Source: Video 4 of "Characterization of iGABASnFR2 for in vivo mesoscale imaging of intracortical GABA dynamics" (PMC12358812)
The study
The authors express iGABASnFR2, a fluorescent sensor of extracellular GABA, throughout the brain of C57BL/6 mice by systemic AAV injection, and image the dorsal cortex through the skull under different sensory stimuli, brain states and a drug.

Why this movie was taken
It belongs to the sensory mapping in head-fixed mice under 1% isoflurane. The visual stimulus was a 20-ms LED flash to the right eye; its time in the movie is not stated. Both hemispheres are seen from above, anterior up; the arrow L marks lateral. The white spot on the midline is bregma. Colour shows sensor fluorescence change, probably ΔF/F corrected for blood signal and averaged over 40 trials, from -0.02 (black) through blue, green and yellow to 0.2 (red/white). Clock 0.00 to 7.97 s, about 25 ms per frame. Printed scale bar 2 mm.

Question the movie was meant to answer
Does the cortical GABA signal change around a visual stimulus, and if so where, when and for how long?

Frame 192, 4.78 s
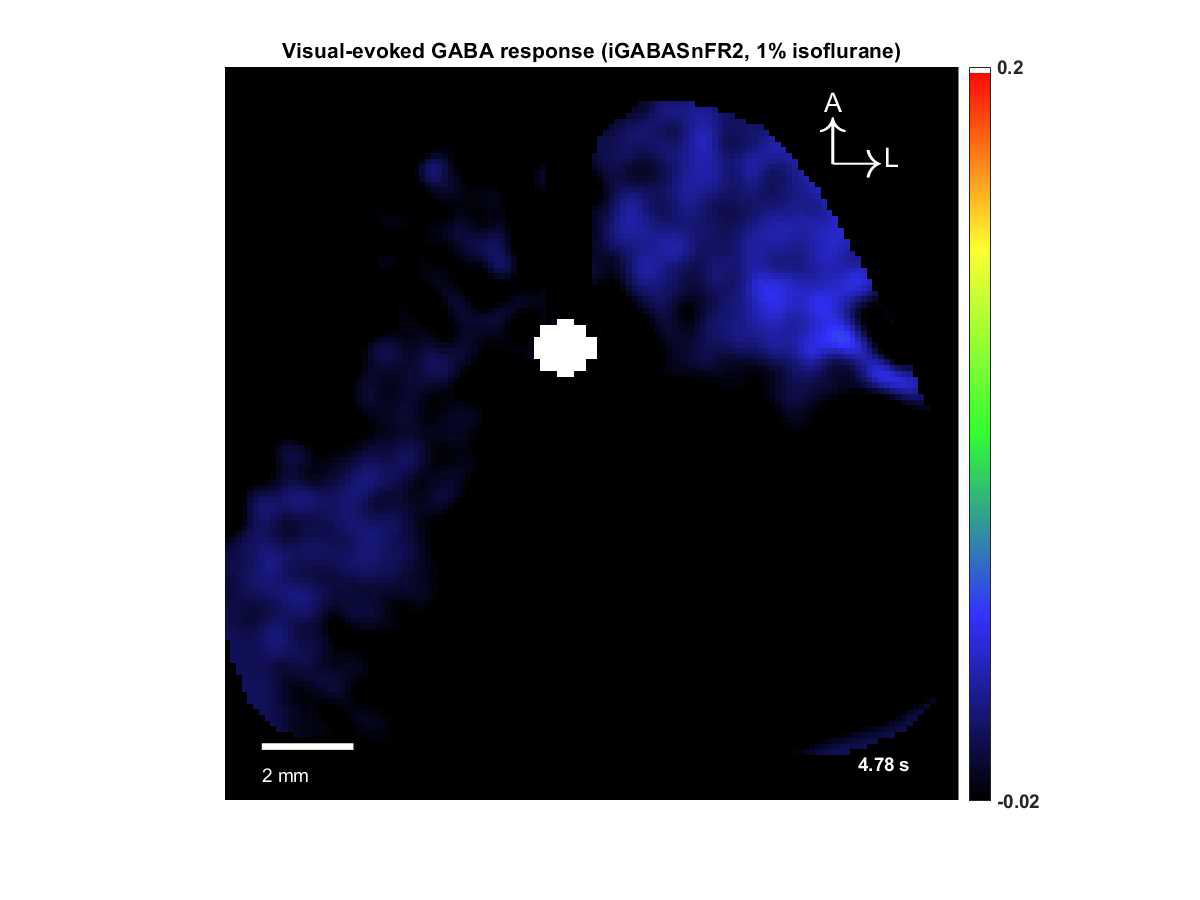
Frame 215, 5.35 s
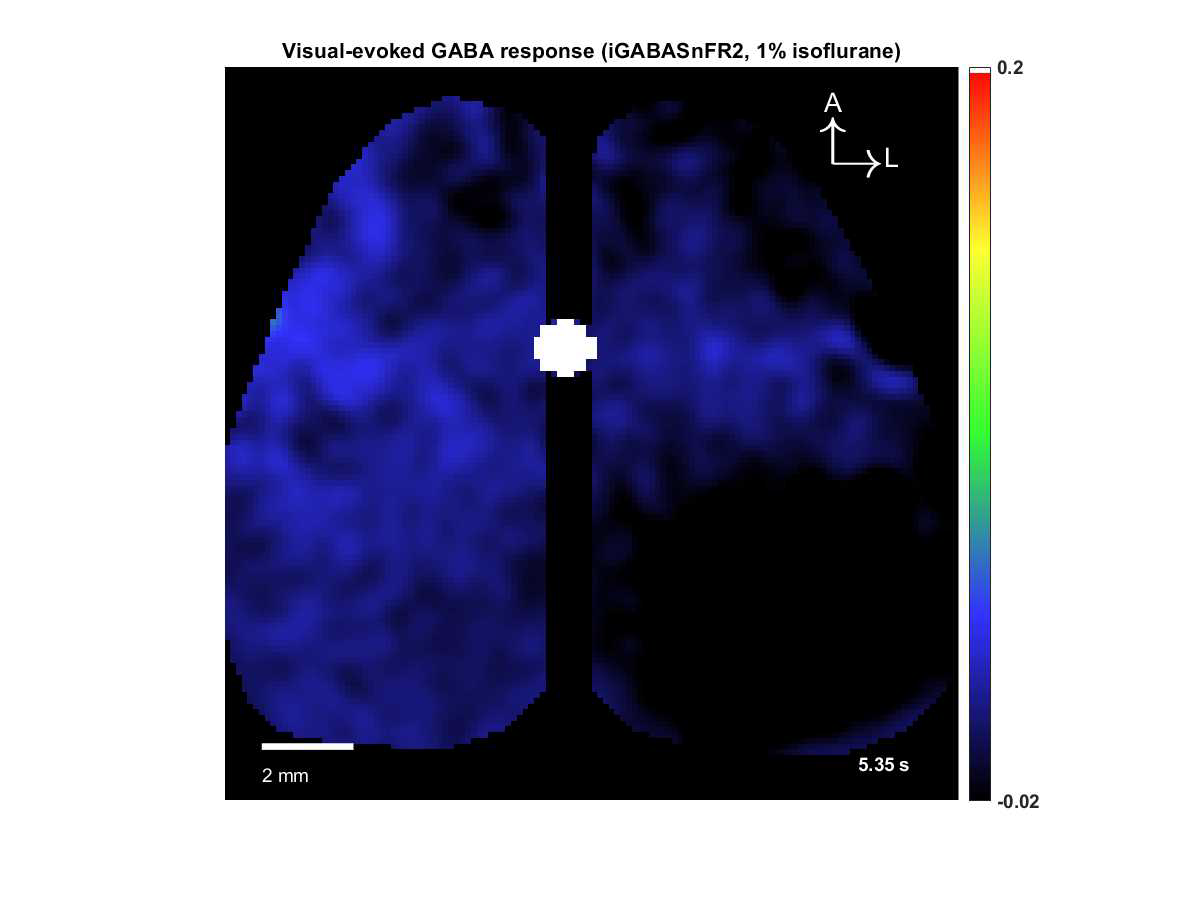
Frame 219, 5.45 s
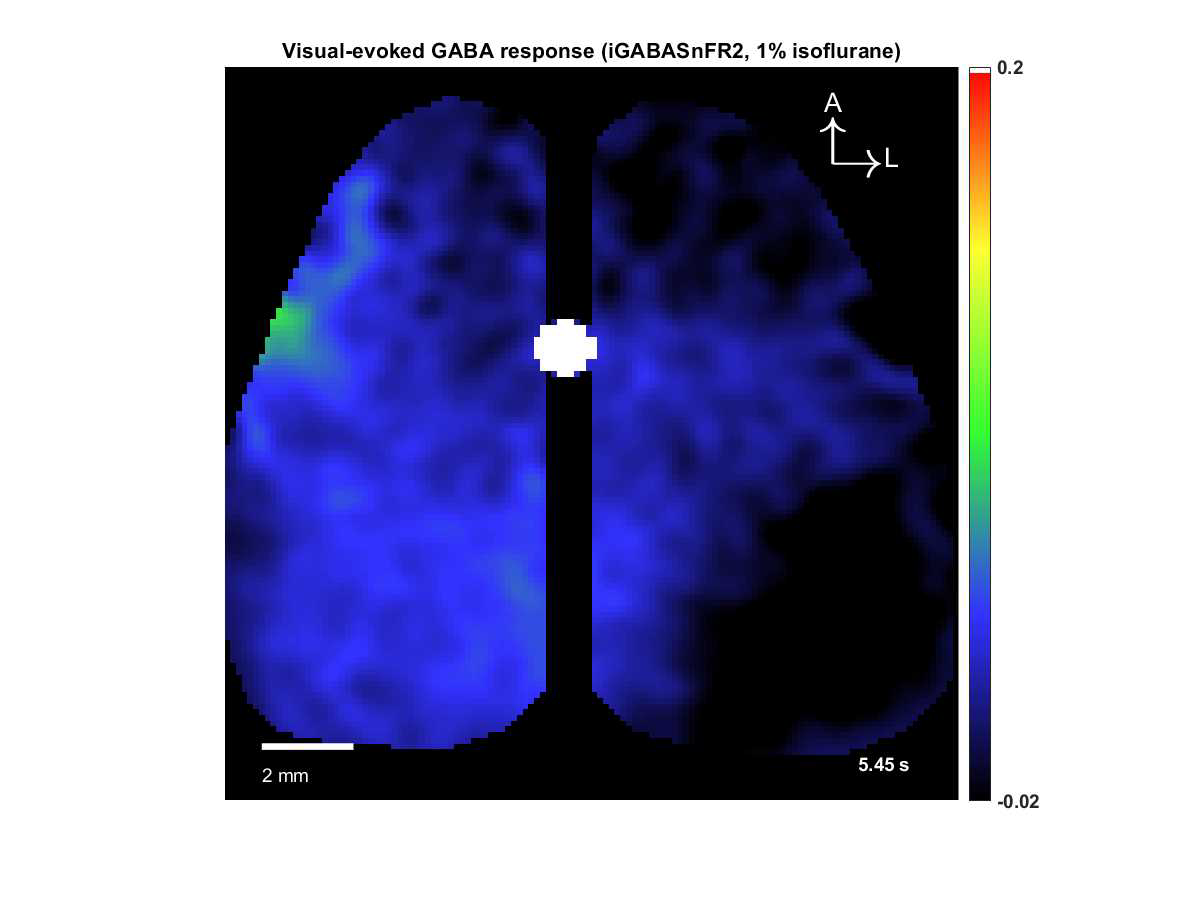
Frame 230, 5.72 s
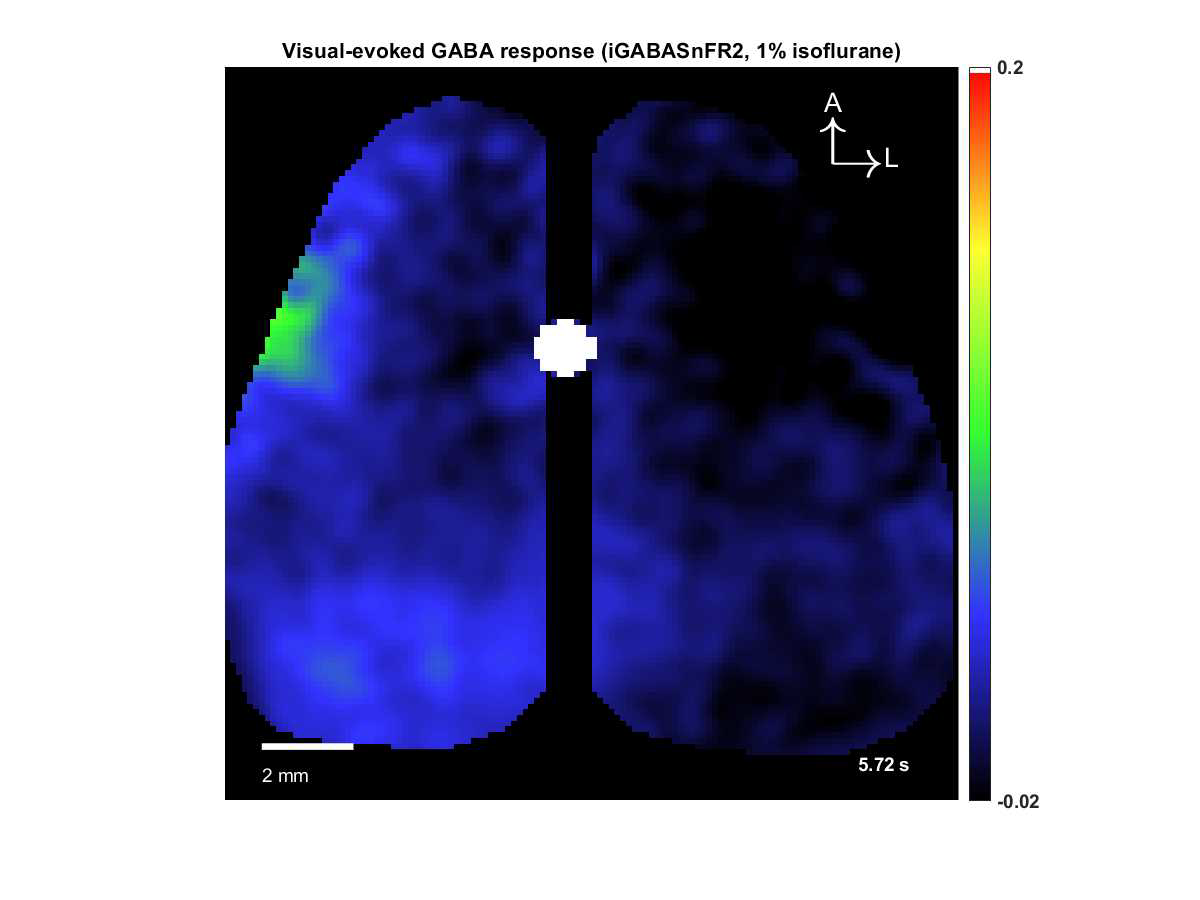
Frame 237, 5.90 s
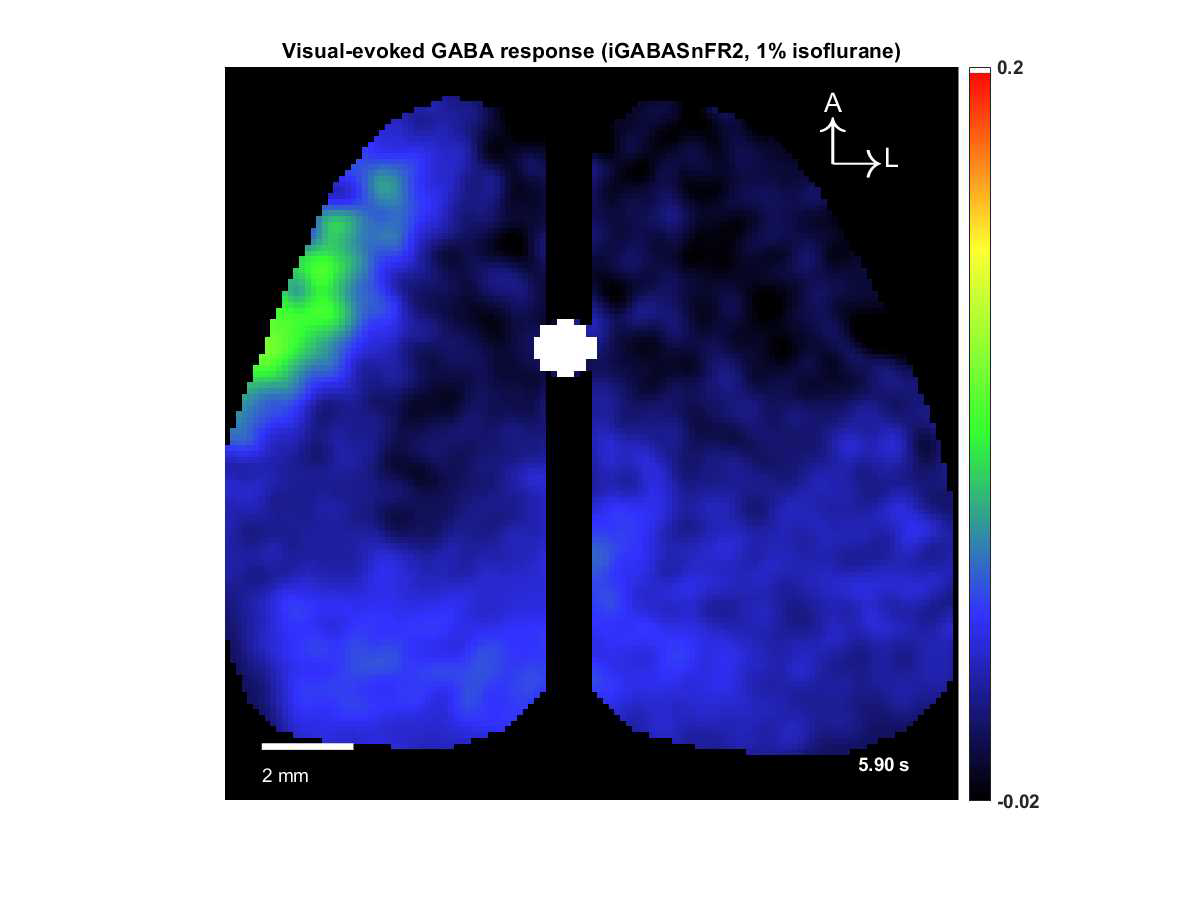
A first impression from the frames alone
The lasting undershoot follows the hemisphere, not the size of the evoked GABA pulse. Frames: the opposite visual cortex also responded (about 0.12 at its focus), yet its posterolateral part is among the first cortex to recover (4.78 s), and by 5.00 s much of that hemisphere, close to the midline, is above the display floor. In the dominant hemisphere the deficit also covers medial visual, retrosplenial and parietal cortex, where the pulse was only of similar or smaller size. These areas stay at the floor at 5.00 s, and a rounded deficit remains at 5.35 s. Cortex with similar evoked amplitude therefore ends up with very different undershoots. Inference: a simple pixel-by-pixel consequence of the GABA load, sensor kinetics or linear filtering predicts similar tails for similar pulses. A hemisphere-specific cause fits better, such as a regional blood-volume response or a loss of tonic release that follows thalamocortical but not relayed drive. The notes describe the undershoot but do not make this matched-amplitude comparison.

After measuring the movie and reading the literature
Post-flash GABA dip: lopsided recovery, cause untested
In one averaged movie, the GABA-sensor signal dips over nearly the whole cortex after a light flash and returns about half a second later in the back of the strongly activated hemisphere, but the pattern reverses at the front of the brain, equally large left-right gaps appear later without a stimulus, and it does not clearly repeat for touch, so leftover blood signal and slow background drift are more likely than a hemisphere-specific GABA effect.

What cannot be tested comes first. The visual movie is one 40-trial average, clipped at -0.02, with no reflectance channel and no inert-fluorophore trace beyond one second. The cause of the dip is therefore inferred.

When a flash reaches visual cortex, the GABA sensor brightens in both hemispheres, more on one side, and then falls below baseline. The first reader argued that recovery follows the hemisphere and not the size of the pulse.

In the back half this is seen. With pixels matched for evoked load, the dominant side leaves the display floor at about 5.35 s and the other at about 4.9 s.

The wider rule fails in this movie. Frontal areas with almost no pulse dip too. Between 4.0 and 4.5 s both matched groups are fully clipped, so depth cannot be compared. Medial and parietal cortex of both sides finally leave the floor within 0.1 s of each other, although the visual foci do differ. In the front half the sign reverses by 0.37 s, and over the whole field the effect is near zero.

Background matters. The matched left-right gap is -0.039 at 5.55 s and +0.040 at 7.3 s, long after the flash. Against my reading, the gap before the flash varies much less, though that period overlaps the baseline window.

Other movies: none of three repeats it clearly. Whisker leans the same way in 5 of 5 matched bins, but regression finds almost nothing (R2 0.02). Hindlimb is opposite in 5 of 7 bins. In forelimb, the best test because its floor is lower, the weaker hemisphere dips deeper in 5 of 6 bins. Whisker and hindlimb are already heavily clipped before stimulation.

High-pass filtering adds some undershoot but cannot lower frontal cortex. Load smeared over 3-4 mm predicts exit time about as well as local load plus hemisphere, but leaves about 0.2 s for hemisphere and is close to a simple gradient.

The best account (about 0.6) is residual blood signal spreading from the most active cortex, plus undamped slow fluctuations. Inert GFP dips about one second after whisker stimulation and drops in V1 on visual stimuli. Against it, this paper's inert control is nearly flat to one second.

The source figures show the start of the dip but stop by one second. What remains new is a posterior recovery asymmetry in one average, most likely not GABA.

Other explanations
1. Slow ongoing neural or anaesthesia fluctuations alone (about 0.2). For: equal-size gap at 7.3 s; ongoing widefield activity exceeds single-trial evoked responses (PMC6510533). Against: a dip follows the stimulus in 4 of 4 movies.
2. Hemisphere-specific loss of tonic GABA after thalamocortical but not relayed drive (about 0.05). For: posterior matched-load gap; weak whisker lean. Against: anterior reversal; hindlimb and forelimb do not agree; dip in non-responding cortex.
3. Hemisphere-specific or regional blood-volume response, the first reader's other suggestion: overlaps the best explanation; a regional spread suffices, a hemisphere boundary is not shown.
4. Filter undershoot (minor contributor): a simulated 0.2 pulse gives -0.017 to -0.03, 0.08 gives -0.007 to -0.012, 0.02 gives about -0.001 to -0.002; cannot floor frontal cortex or separate matched pulses.
5. Sensor kinetics: culture decay about 73 ms (PMC12999171), too fast.
6. Display clipping: hides depth and exaggerates duration, but does not create the sign.

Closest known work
Nearest: PMC10853926 (opened), whisker-evoked dip in GFP and 5-HT sensor mice, peak 1.05-1.1 s; same sign and timing, but two-photon, local field. Left as new: only the posterior left-right recovery gap at matched load in one visual movie.
PMC12119086 (opened): visual stimuli lower GFP in V1, heterogeneous over cortex; no matched two-hemisphere test.
PMC6510533 (opened): bilateral ongoing fluctuations add linearly to unilateral visual responses; least bilateral in monocular V1; not GABA, no undershoot in passages read.
PMC12999171 (opened): iGABASnFR2 properties; no undershoot in passages read.
PMC13735383 (opened): slow GABA clearance, which predicts lingering signal, not a dip.
PMC12358812 and PMC12716442 (opened): source and erratum.
Of all these, search-matched passages or one stretch were read, not the whole papers.

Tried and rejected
Matching by peak and by integral (both give the posterior gap). Block regression with hemisphere term; blurred load at seven widths; anterior/posterior split; same tests in three other movies; matched difference over the whole clock as background; simulated 0.1-5 Hz filters. First decoding script failed, rerun. Hindlimb right focus trace was saturated. Depth not measurable in the visual movie. Blocks are not independent: the figure caption describes one mouse. Not run: anything needing reflectance, unclipped data or late cpSFGFP.

